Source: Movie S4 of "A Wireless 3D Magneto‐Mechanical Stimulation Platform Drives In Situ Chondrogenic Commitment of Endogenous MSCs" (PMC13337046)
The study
The authors make magnetic iron-oxide particles ("nanomotors", about 180 nm, coated with polydopamine and the stem-cell-binding E7 peptide), let rat bone marrow mesenchymal stem cells take them up, and drive them with external magnetic fields to stimulate the cells mechanically from inside.

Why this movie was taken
To see how nanomotors taken up into lysosomes behave in cultured cells under a rotating, fluctuating 3D magnetic field (label "3D MF"; 20 mT, [1,1] Hz, meaning a 1 Hz oscillating axial field combined with a 1 Hz rotating field). A companion movie uses a rotating 2D field (20 mT, 1 Hz). Single greyscale panel that looks like transmitted light, with no visible fluorescent marker; the text says confocal microscopy was used. The yellow arrow is not explained; it probably points to the nanomotors of interest. Not every dark granule is necessarily a nanomotor. Scale bar 10 µm. Frame interval, playback speed and total duration are not stated; no clock is printed.

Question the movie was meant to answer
How, if at all, do nanomotors inside the cell move while the 3D field is applied?

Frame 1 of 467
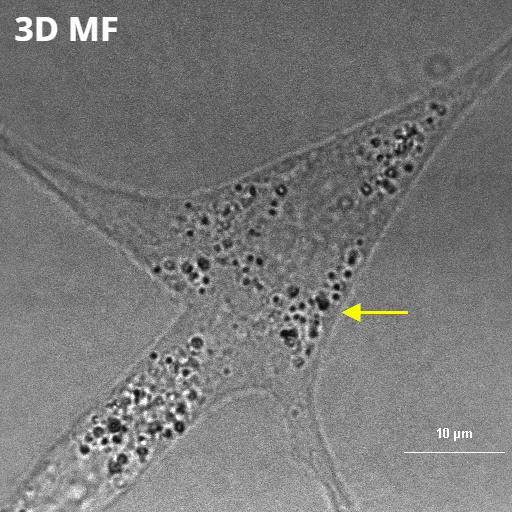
A mesenchymal stem cell, spread on its substrate and drawn out into several tapering processes, holds its endocytic cargo as dozens of dark granules packed into its arms and around the cell body. Cells like this normally take up particles by endocytosis, helped here by the E7 peptide, and pass them to lysosomes, which motors carry along microtubules through a crowded, viscoelastic cytoplasm. Many granules measure roughly 0.5 to 1.5 µm, far larger than one 180 nm nanomotor, so a loaded one is probably a lysosome holding many particles. Dark iron oxide and polydopamine would give that contrast, but lipid droplets and unloaded vesicles can look similar without a label. The smoother, granule-poor area in the upper body, with a faint round body inside, is probably the nucleus, which would exclude vesicles.

The experiment asks whether magnetic torque and force can move this cargo against membrane tethering, the cytoskeleton and crowding. A field-driven granule should turn or wobble in step with the 1 Hz field, whereas motor transport would give directed runs and thermal motion random jitter. For now the cell is well spread with smooth, unblebbed edges, and dark, partly clumped granules lie beside the arrow near the cell margin. One frame cannot show whether any are moving.

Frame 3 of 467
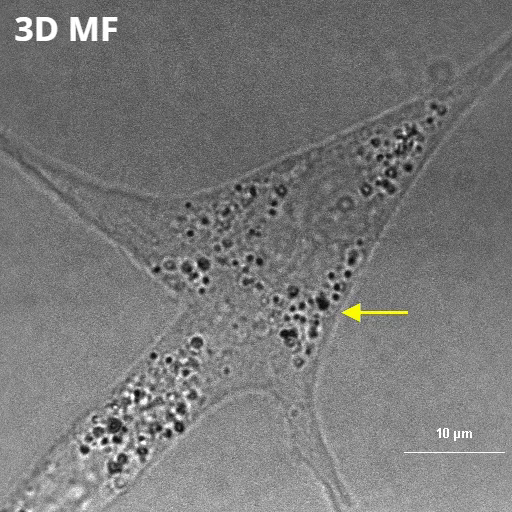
The cell holds most of its granules still, but a few selected ones change within these frames. Near the cell centre, a small granule lying between two others swings from one neighbour to the other, by roughly 0.4 µm, and now looks joined to it. In the lower arm, the largest dark granule and the small one beside it change their shading and contact, and the arrowed clump alters its outline slightly. The large pale-centred granule at the upper end of the lower arm and the isolated dark granule beside it barely change, so a shift of stage or focus would not explain this.

Magnetic torque on the few lysosomes that carry enough nanomotors would act in this selective way, while crowding and cytoskeletal attachment hold their centres. Thermal jitter of loosely held vesicles could look the same over so few frames. The interval may cover only part of a 1 Hz cycle, so a repeat is needed before the field can be credited.

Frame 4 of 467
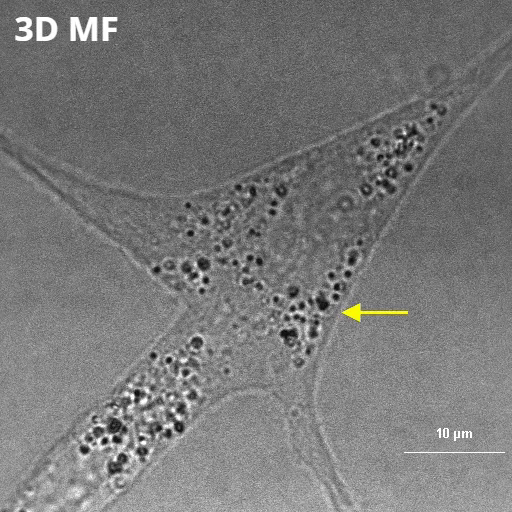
The cell's cargo hardly changes between these two frames. The small central granule stays against the neighbour it has just swung to, the paired granules in the lower arm keep their contact, and the forked clump and marginal row keep their spacing. The arrowed clump changes its outline a little while its centre stays within about 0.05 µm, which would fit a small tilt or jitter. No granule makes a directed run.

So brief a step says little about the field. A lysosome turned slowly by magnetic torque would also look almost still from one frame to the next, and one resting between thermal excursions would too. The margin and processes hold their place, so the cell is not contracting or extending. Crowding and cytoskeletal attachments probably hold the granule centres, but with the field phase unknown, these frames cannot separate a slow forced tilt from passive motion.

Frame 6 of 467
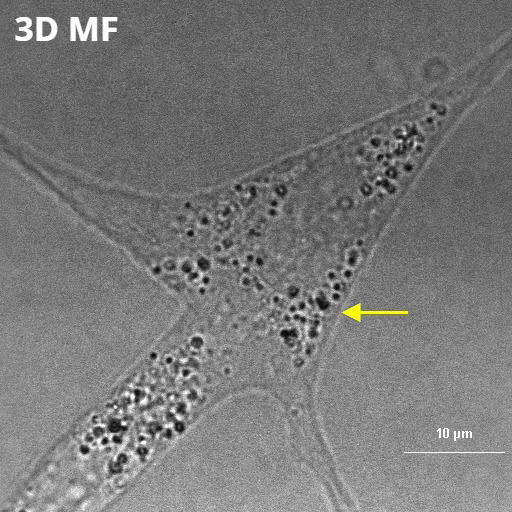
Selected granules now reorient while the cell around them holds still. The small granule near the cell centre swings back from its first neighbour to the other, reversing its earlier move of about 0.4 µm. In the lower arm, the largest dark granule loses its paler ring and a bright gap opens between it and the small granule at its side, as if the pair had tilted. The arrowed clump also changes outline, with its lobes standing out on the nuclear side while its centre stays put.

The isolated granules at the upper end of the lower arm and the marginal row do not change, so a focus shift is unlikely. Uneven nanomotor loading would explain why only some lysosomes respond, since torque grows with the iron they carry. An irregular aggregate shows a turn that a round granule hides. Thermal wobble remains possible for any one of them, and the changes need to repeat in step before torque can be favoured.

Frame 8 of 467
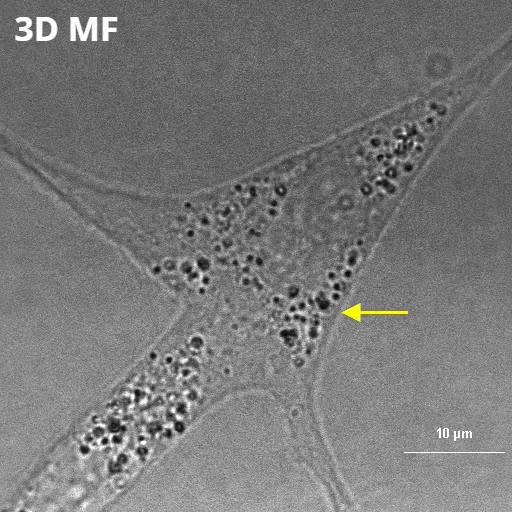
The responding cargo comes back towards its starting arrangement, as expected of bodies that are tethered or caged but can still tilt. The arrowed clump is again a dark mass with a smaller lobe on its nuclear side, close to its outline at the start, and its centre has moved by less than 0.1 µm. The small central granule stays against the neighbour it began beside, and one clustered body deep in the lower arm also looks nearly as it first did. The large dark granule in the lower arm regains its paler ring, so its earlier loss was probably a reversible tilt and not a change in its contents.

Several separated sites returning over the same seven frames is what a common periodic drive would produce, although one return does not make a rhythm. The marginal row and the isolated granules keep their places throughout, so stage drift or a whole-cell movement would not explain it. No granule makes a directed run, and the cell's shape holds.

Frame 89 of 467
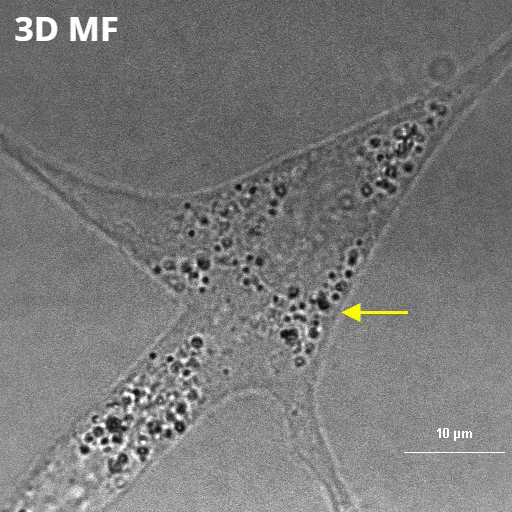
Selected cargo in the cell now beats steadily: about eleven cycles pass, each lasting 7.6 frames. The arrowed clump, the small central granule, the paired granules of the lower arm and several others share this beat, each around its own fixed centre, while neighbours a micrometre or two away stay still. Thermal jitter has no such period, and motor transport would not pause and return on one clock, so a rotating field turning iron-loaded lysosomes is the best explanation. If one beat is one cycle of the 1 Hz field, this interval lasts about 11 s.

The arrowed clump also drifts slowly by about 0.2 µm toward the margin near frame 40 and comes back, as elastic confinement would allow. Between roughly frames 45 and 95 the whole cell passes through a slightly different focus, so the paling of one granule in the marginal row and the greyish granules at the upper end of the lower arm may be height effects and not lasting rearrangements. The cell's outline and processes are intact, with no blebbing or retraction.

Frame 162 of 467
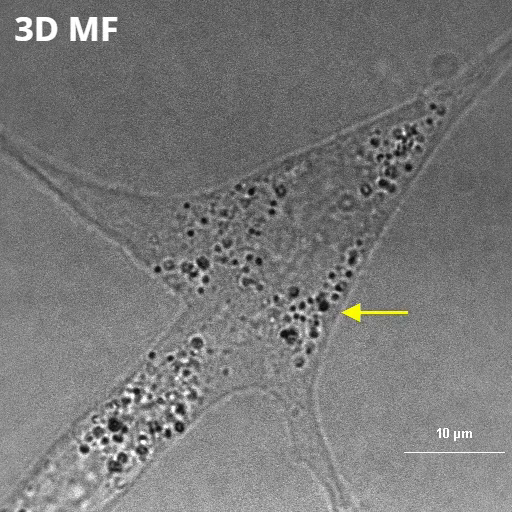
The cell keeps its cargo caged while the beat continues through about ten more cycles at the same sites. The arrowed clump's elongation now rises and falls about twice in each beat, as an elongated body would if it were turned and presented the same outline twice per cycle. Its centre lies only about 0.1 µm further down the margin than before, partly because a small granule above it is now resolved separately, so this is not net transport. The forked clump and the large granules of the lower arm hold their places.

Near the cell centre, the small granule still swings between its two neighbours in time with the beat, so whether it looks joined to one or the other depends on the moment. Just inside the arrowed clump several granules are resolved more clearly, which regrouping or the recovery of focus could explain. One pale granule in the marginal row is dark again, so its paling was probably a reversible height effect. The cell stays spread and unblebbed.

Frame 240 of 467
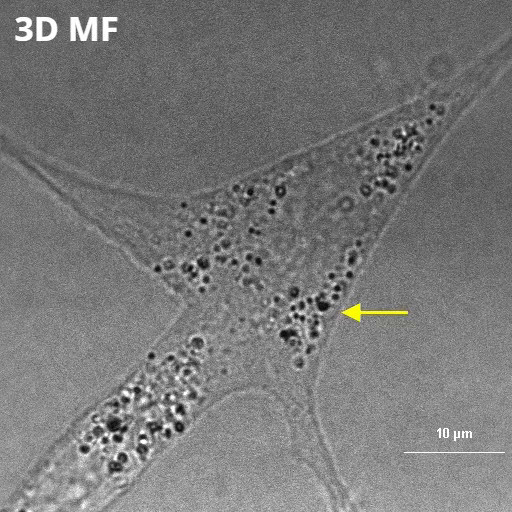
The cell still anchors its beating cargo, with about ten more cycles at the same period. The arrowed clump turns or rocks at its site, and its centre is unchanged to within 0.05 µm, so the field is working against a cage without moving the lysosomes along. The forked clump beats weakly too. The pale, ring-like body beneath its dark mass has been there from the start, but it now stands off more clearly, with a second small granule beside it. The clump is probably several lysosomes that tilt or slide against each other, although a height change of one member would look similar.

Toward the left process, several granules have moved outward by roughly 0.2 µm while a nearby granule barely moves. That shift is slow and one-way and does not follow the beat, which favours local vesicle traffic or cytoplasmic remodelling over a magnetic pull. The slender lower process has a slightly more angular edge but is not retracting.

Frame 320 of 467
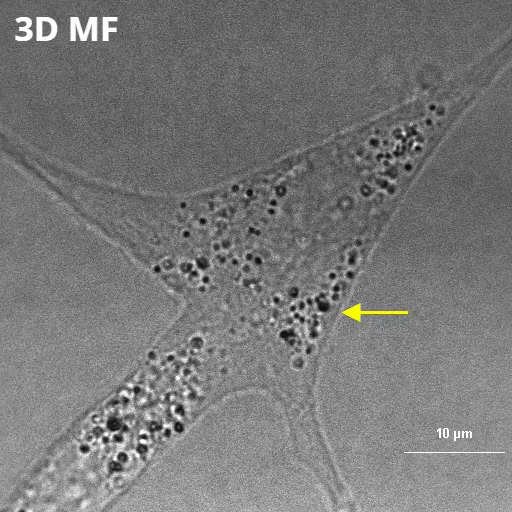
The cell keeps its iron-loaded cargo anchored while the field goes on turning it, for ten to eleven more beats. The arrowed clump is at the same site, within about 0.1 µm, and its elongation still rises and falls about twice per beat, so it is moving in place although any one frame shows only a compact dark mass. The deepest clusters in the lower arm beat most strongly, and the large pale-centred granule at that arm's upper end stays still, which suggests that lysosomes differ in how many nanomotors they hold or how firmly they are tethered.

The body beneath the forked clump's dark mass now looks darker and less ring-like, so its earlier paleness was probably a reversible tilt or height change.

Granules toward the left process have moved outward by a further 0.1 µm or so. Apparent regrouping near the cell centre is at least partly the small granule swinging between its neighbours. Slow motor transport or cytoplasmic remodelling would explain the outward shift better than a rotating field. The cell remains spread, without blebbing or retraction.

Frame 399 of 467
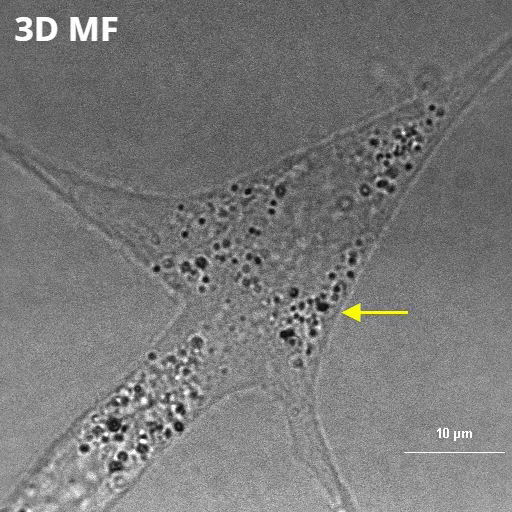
The cell still confines its heavily loaded cargo, and the beat runs on through about ten more cycles. Around frames 325 to 345 the arrowed clump settles about 0.1 µm lower along the margin, and a small granule above it stands clear for much of each beat, with the dark mass swinging back towards it. Repeated torque may have worked two docked lysosomes slightly apart, although a height change of one would look similar. The forked clump's dark bodies now look like one broad, side-by-side pair, so its members probably shift against each other without separating.

Several granules toward the left process have moved outward together by roughly 0.1 to 0.2 µm, while the lower-arm landmarks have not. Slow local cytoplasmic flow or cortical remodelling may carry these neighbours together, since the movement is steady and not in step with the beat. A pull shared by all the magnetic cargo remains unlikely.

A pale, ring-like vesicle in the slender lower process is visible again where it has lain all along, so it has probably changed height and not moved in. The cell remains spread and unblebbed.

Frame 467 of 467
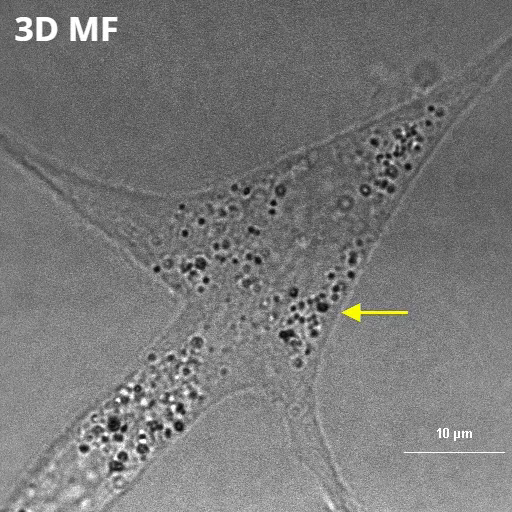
The cell ends the movie with its loaded lysosomes still caged and still beating, so the field has turned or rocked them in place without carrying them across the cytoplasm. In the last frames the arrowed clump alternates between a rounder mass and one drawn out towards the small granule above it, so its rounder shape in the final frame is only one phase of the beat. The central granule and the lower-arm clusters go on swinging in time with it. The forked clump again shows a paler body beneath its dark mass, so that arrangement recurs and is not a permanent separation.

Near the inner end of the upper arm's granule cluster, a broad dark granule has resolved into smaller ones and stays that way over many beats, through local regrouping or a height change. The granules toward the left process have nearly stopped shifting outward, which weakens the case for a sustained local flow.

The cell remains spread and unblebbed. A shared beat at separate sites, with still neighbours, is not thermal or cytoskeletal motion; magnetic torque is the likely cause, although there is no field-off stretch to prove it.

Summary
The mesenchymal stem cell holds dozens of dark granules, probably lysosomes, and a minority of them beat in place for the whole movie. At least fifteen sites, including the arrowed clump, a small granule near the cell centre, the forked clump and several clusters in the lower arm, repeat the same motion every 7.6 frames from the first frames to the last, about 62 cycles. Granules a micrometre or two away stay still. The movement is small: most granule centres swing by less than 0.1 µm, and the central granule swings by 0.3 to 0.4 µm between two neighbours. The arrowed clump's elongation rises and falls about twice per cycle, as expected if an elongated body is turned and shows the same outline twice.

Slower changes ride on top. The arrowed clump ends about 0.25 µm further down the margin, partly because a small granule above it comes apart from it, and granules toward the left process move outward by 0.3 to 0.7 µm. No granule makes a long directed run, and the cell stays spread and unblebbed.

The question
Yes: nanomotor-loaded lysosomes probably turn or rock in place in step with the field, without being carried through the cell. Thermal motion has no fixed period, motor transport would not return on one clock, and a focus or stage vibration would move the still neighbours too. The companion movie of another cell in the rotating 2D field shows the same period in frames, so an external drive is more likely than a rhythm of this cell. If one beat is one 1 Hz cycle, the camera ran at about 7.6 frames per second and the movie lasts about 62 s. That cannot be checked, because no clock is printed and an elastically held body can also oscillate at twice the field frequency (PMC4728338).

In other cells, micrometre-long magnetic wires in the cytoplasm turn with a slowly rotating field and switch to back-and-forth oscillation at faster rates (PMC4728338). That makes rocking plausible here, but particles inside lysosomes may turn more freely, and the movie cannot tell full rotation from rocking for a compact clump. It has no field-off control.

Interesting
Only some granules respond. They may carry more iron, be less round, so that turning shows, or be less firmly tethered. I am sure of the selectivity, but not of its cause. Iron imaging of the same granules with a lysosome marker, with the field off and at 0.5 and 2 Hz, would test this.

A faint, out-of-focus ring over the smooth, probably nuclear area beats as well, so it is more likely a loaded lysosome above or below the nucleus than a body inside it. A z-stack would show whether the nucleus is being pressed by it.

Granules toward the left process move outward together, most of it between about frames 90 and 400, while one near them stays put. This drift is not in step with the beat, so local cytoplasmic flow or cytoskeletal remodelling is likelier than magnetic pull. Field-off movies, and blebbistatin or nocodazole treatment, would separate these.

